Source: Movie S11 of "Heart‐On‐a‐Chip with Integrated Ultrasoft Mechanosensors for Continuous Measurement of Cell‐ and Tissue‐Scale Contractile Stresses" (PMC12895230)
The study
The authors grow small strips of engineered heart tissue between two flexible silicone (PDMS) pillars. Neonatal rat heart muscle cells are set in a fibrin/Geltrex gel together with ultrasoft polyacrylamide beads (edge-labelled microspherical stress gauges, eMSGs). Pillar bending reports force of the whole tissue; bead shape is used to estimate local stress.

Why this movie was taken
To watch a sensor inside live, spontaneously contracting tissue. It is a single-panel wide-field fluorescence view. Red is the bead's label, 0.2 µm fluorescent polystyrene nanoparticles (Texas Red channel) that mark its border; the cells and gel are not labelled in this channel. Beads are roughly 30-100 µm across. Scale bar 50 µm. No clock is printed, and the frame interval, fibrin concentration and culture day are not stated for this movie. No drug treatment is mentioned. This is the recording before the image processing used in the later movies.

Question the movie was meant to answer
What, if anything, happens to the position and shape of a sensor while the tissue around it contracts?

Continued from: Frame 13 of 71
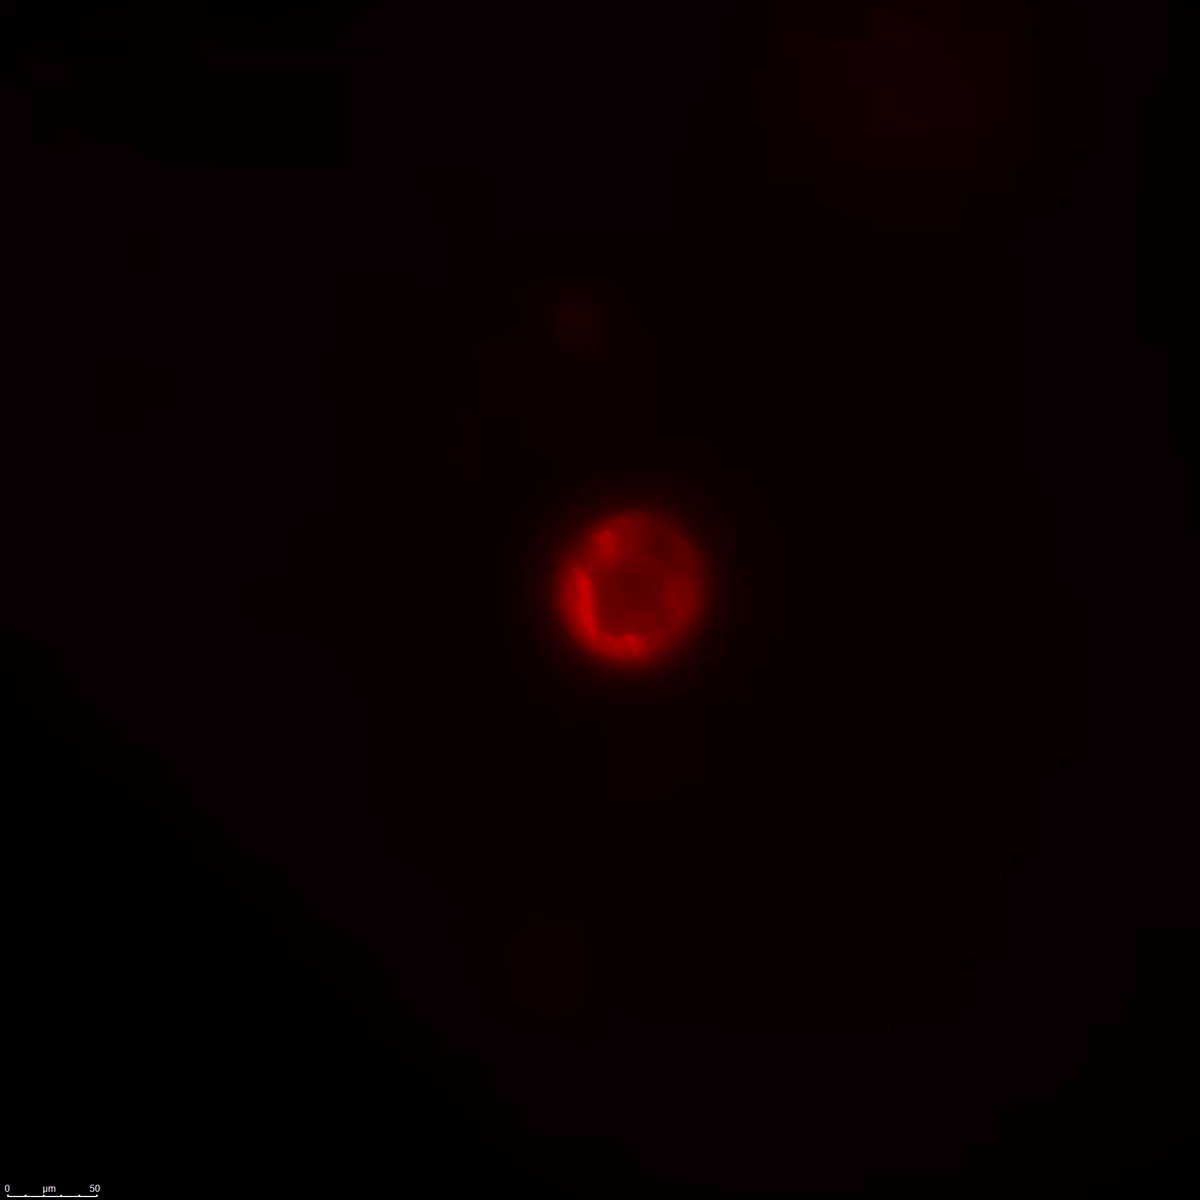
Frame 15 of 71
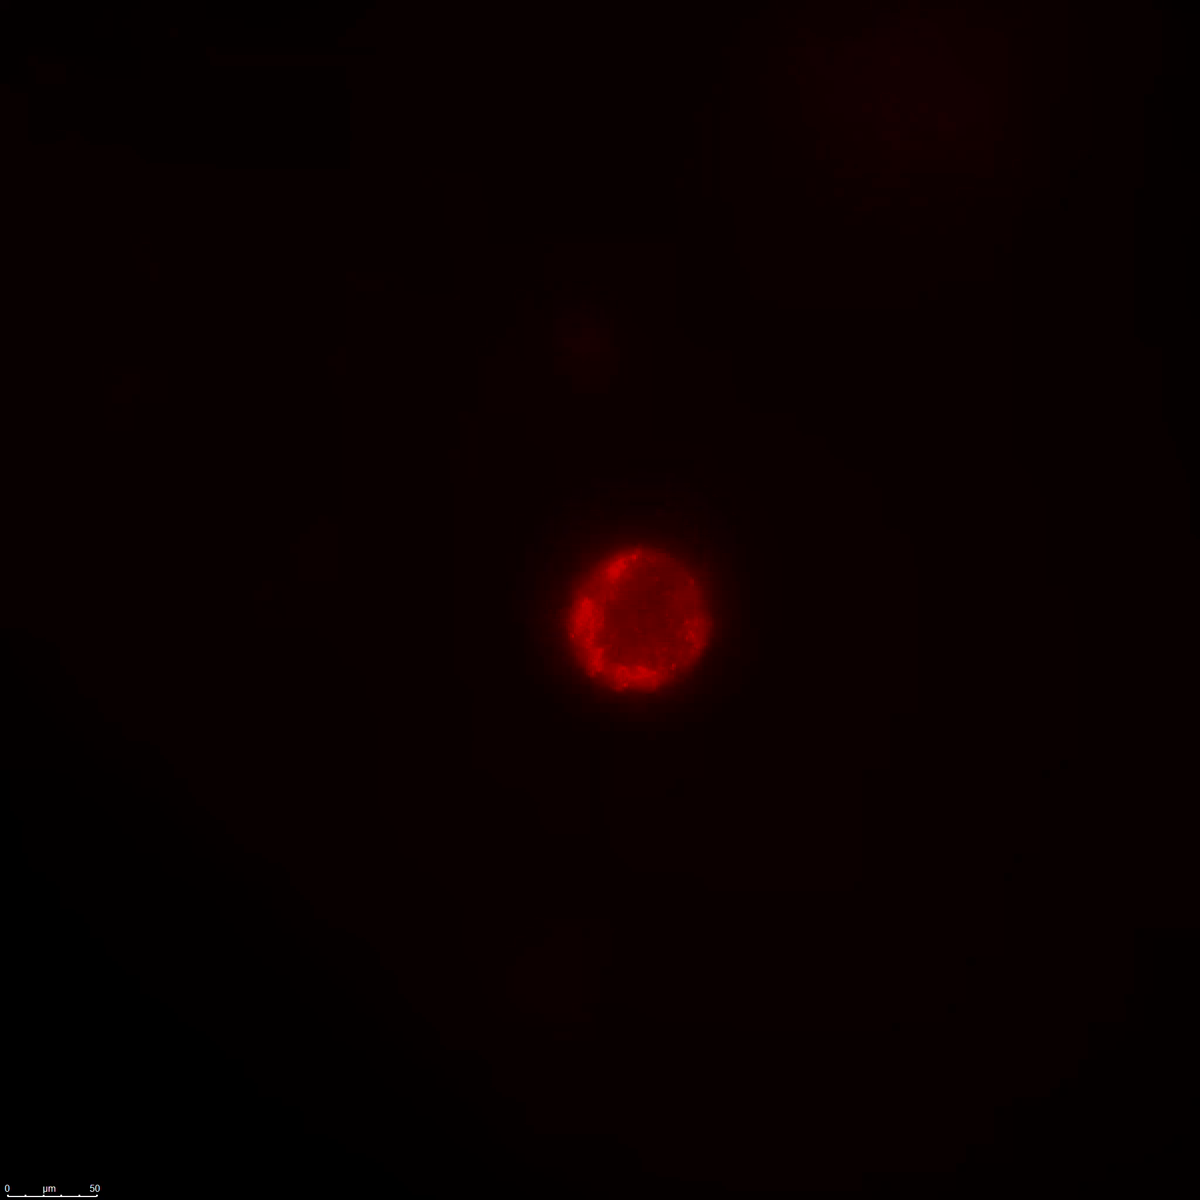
The tissue relaxes from its third beat, probably as calcium is cleared, cross-bridges detach, and the gel and pillars draw the myocyte network back. It carries the sensor about 10 µm and then 7 µm away from the faint neighbouring bead, the second step slightly more sideways. This brings the bead to within about 1 µm of its frame 1 position, as after the first beat, which confirms that frame 13 was a separate shortening. It took two frames to come back, against a single large step after the second beat, so either recoil was slower or sampling caught a different phase.

The neighbour moves the same general way, but it is too blurred to prove that the tissue between them lengthened.

By frame 15 the sensor is almost circular and close to its frame 1 size, with crisp nanoparticle patches back at its border. This supports frame 13's apparent growth as largely a focus effect, and indicates little lasting in-plane deformation or rotation after tens of micrometres of transport.

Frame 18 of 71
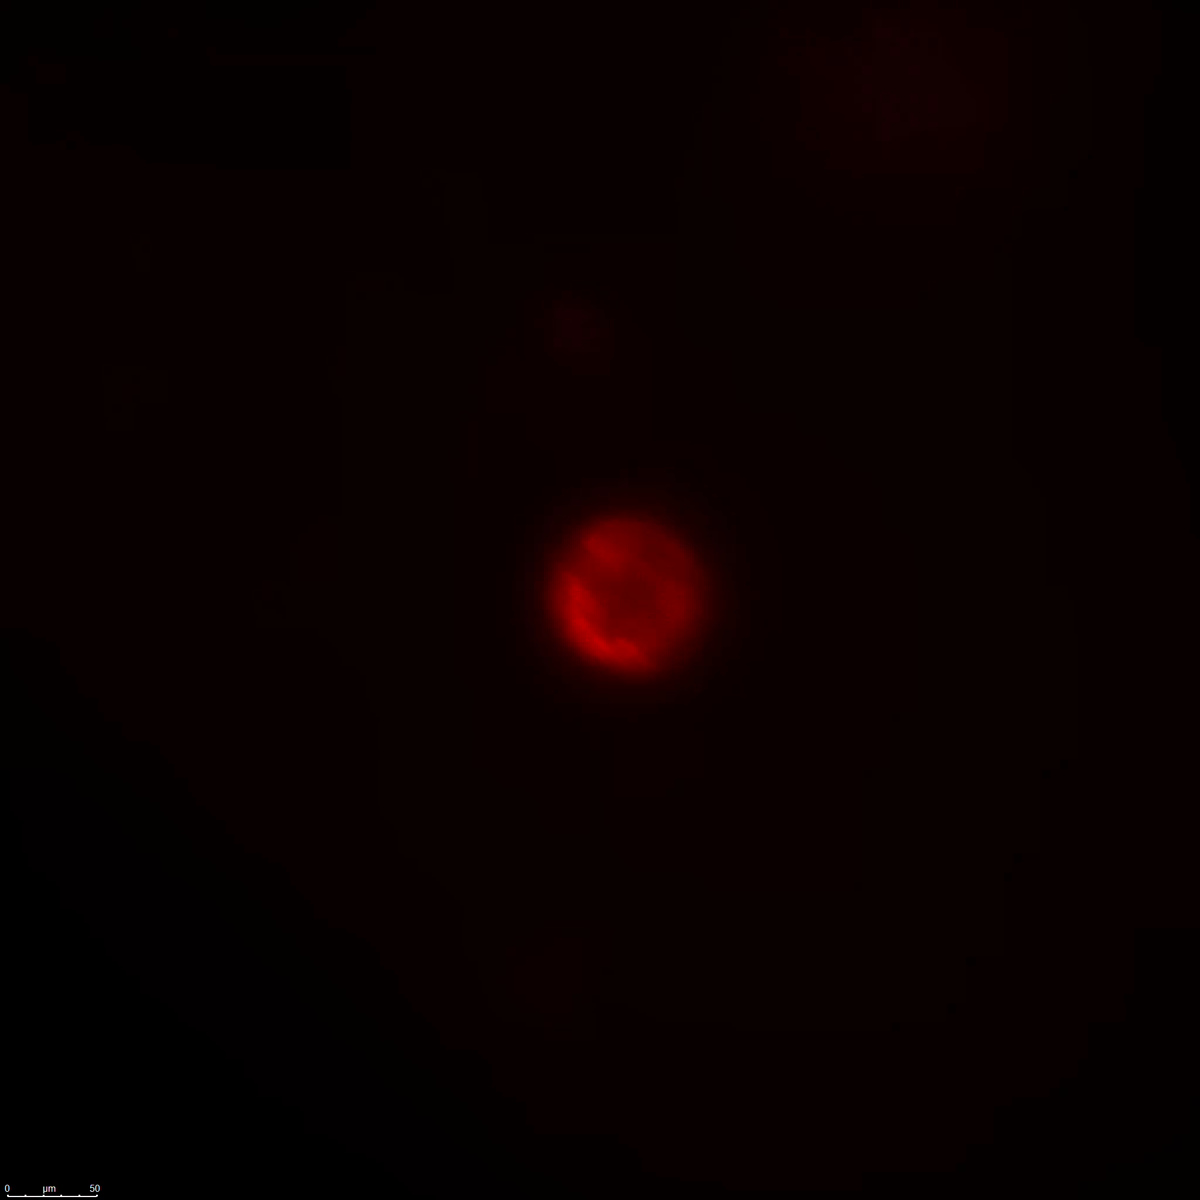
The myocytes have probably begun a fourth beat after a short rest. The sensor barely moves between frames 15 and 16 and stays round and sharply outlined, in keeping with relaxation having ended. It then drifts about 4 µm sideways, and by frame 18 the tissue sweeps it about 19 µm, largely back the other way. A small shift before a fast pull also came at frame 5, but to the opposite side, so the early drift may come from cells elsewhere in the strip shortening slightly sooner, and not always the same ones. The faint neighbouring bead follows both moves, so transport is again shared.

Movement began near frames 5, 10, 13 and 17, so spontaneous beating is irregular, with three to five frames between starts.

The sensor looks about 5% larger and, if anything, rounder than at rest, with blurred nanoparticle patches streaked along its oblique path. Defocus and motion during exposure could explain this, so it does not establish strain.

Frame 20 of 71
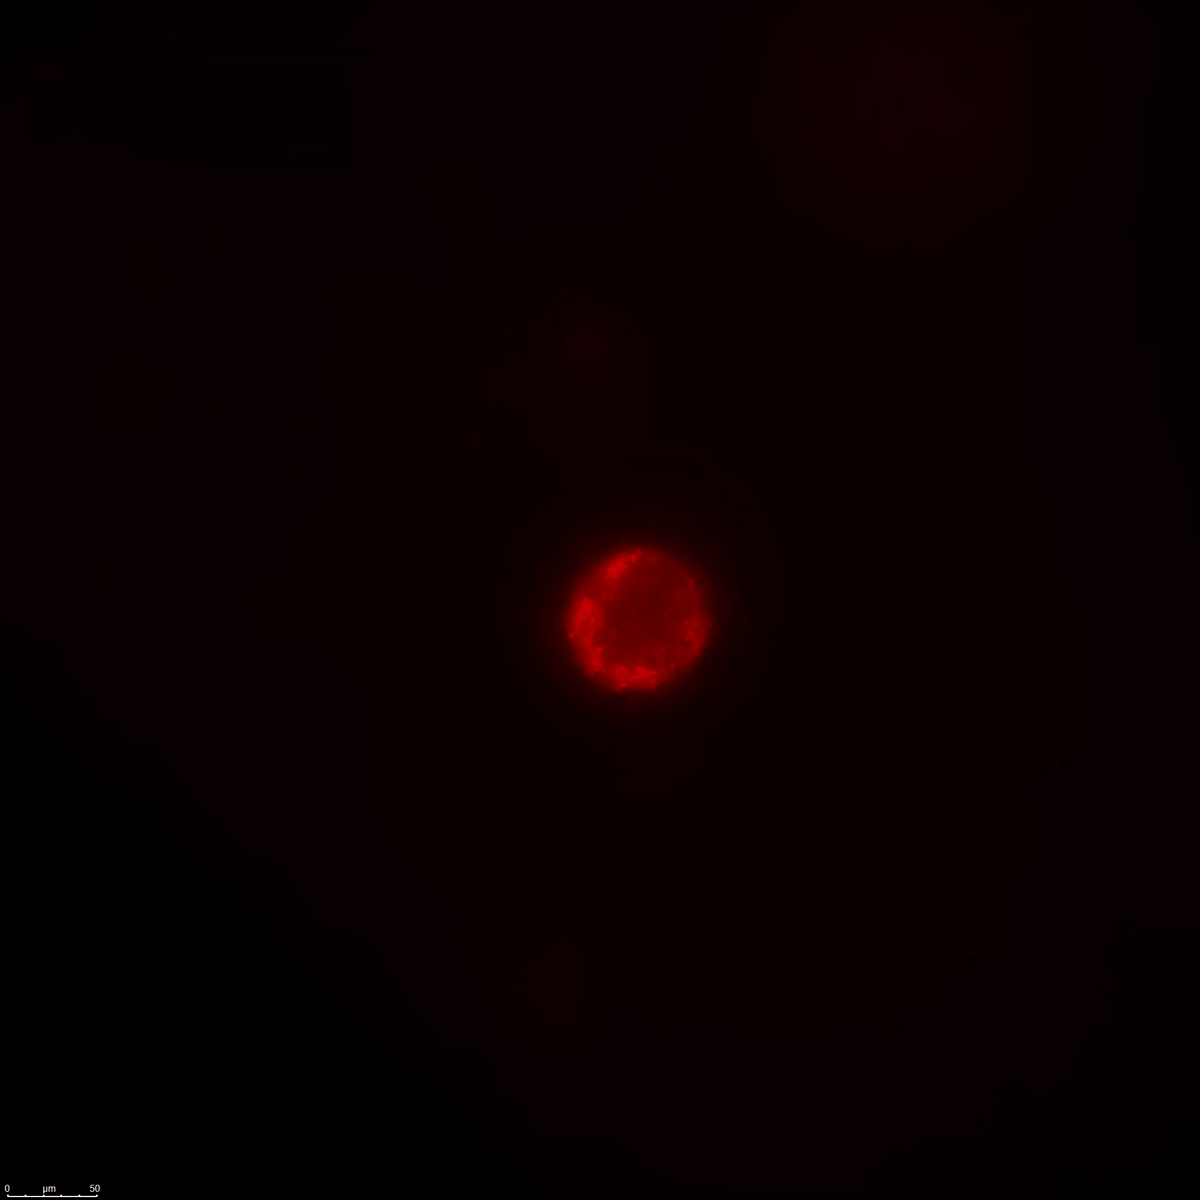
The myocyte network is probably relaxing from its fourth beat, with calcium being cleared, cross-bridges detaching, and the gel and pillars recoiling. The sensor moves about 6 µm to frame 19, away from the faint neighbouring bead, then about 10 µm along a more sideways path to frame 20. The slower first step is already a return, so peak shortening probably fell near frame 18 or just after it. The neighbour shifts similarly, so the tissue still carries both together.

By frame 20 the bead is within about 1 µm of where it rested at frames 15 and 16, so this beat also ends at the same resting place about three frames after it began. It is again nearly circular, with its nanoparticle patches in the same order and fine texture in place of streaks. Its outline has shrunk most across the direction in which it had been streaked wide, so frame 18's extra size was probably mostly defocus and motion blur. No directional strain remains in this plane.

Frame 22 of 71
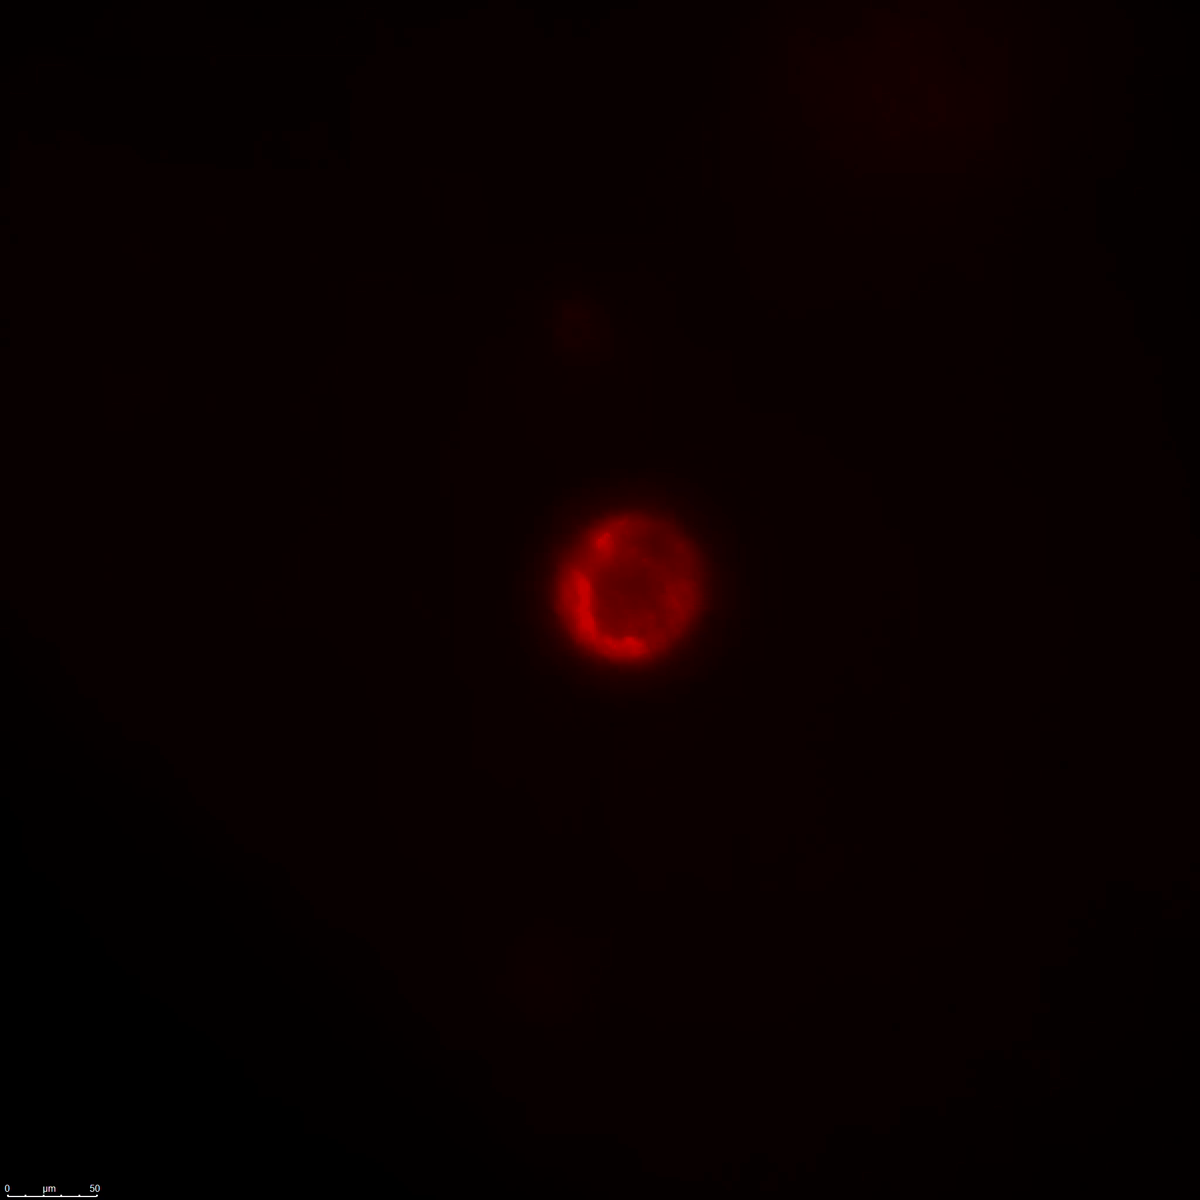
The myocytes have probably started a fifth beat with almost no rest after the fourth. The tissue first carries the sensor about 4 µm past its resting place, away from the faint neighbouring bead, then sweeps it roughly 21 µm the other way by frame 22. The small step resembles the one at frame 5, so it is probably the opening of the new beat, with cells elsewhere in the strip pulling first, although a slight overshoot of recoil is possible. The fast reversal fits a new wave of calcium-triggered shortening. The interval since the last start is again short and the pause very brief.

The neighbour follows by perhaps 15 µm and the gap at frame 22 is only 1-2% below its usual 150 µm, within the neighbour's blur. Shared transport dominates, and local shortening between the beads is not shown.

The sensor lengthens from about 5% to 9% longer than wide, with its long axis oblique to the path and its short axis almost unchanged. The same oblique oval accompanied frames 6 and 13. Smearing along the path does not readily explain it, so a small uneven load on the bead is plausible. Its nanoparticle patches lie inside a soft outline, however, so displacement or tilt along the viewing axis remains an alternative.

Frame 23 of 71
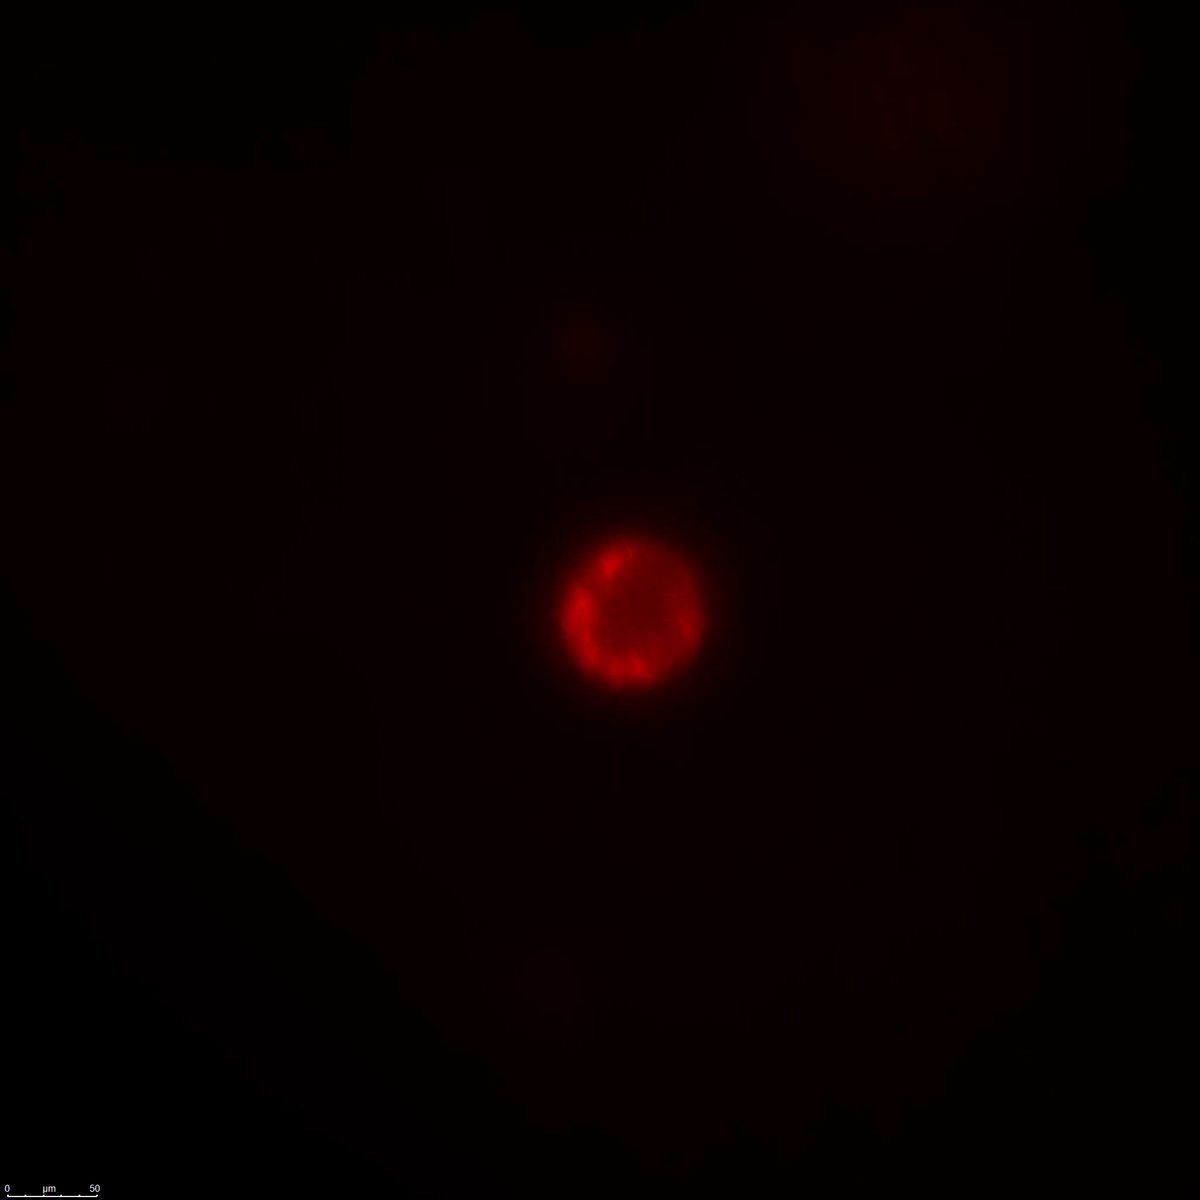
The tissue is probably relaxing from its fifth beat, as calcium is pumped back into the sarcoplasmic reticulum, cross-bridges detach, and the stretched gel and bent pillars draw the myocyte network back. The sensor's travel reverses: after its fast sweep toward the faint neighbouring bead, it moves about 13 µm away from it in one step, to within about 5 µm of its resting place. The switch happens between samples, so peak shortening is not captured.

The neighbour moves about 11 µm the same way, so transport is mostly shared. Their separation returns to its usual value within the neighbour's blur, so no length change of the tissue between them is resolved.

The sensor's oblique elongation falls back from about 9% to 5-6%, its resting level, even though it is still moving quickly. That argues against simple motion smear as the source of frame 22's oval. Its nanoparticle patches are still streaked but keep their order. Release of a small uneven load fits, although the bead is also moving back toward focus.

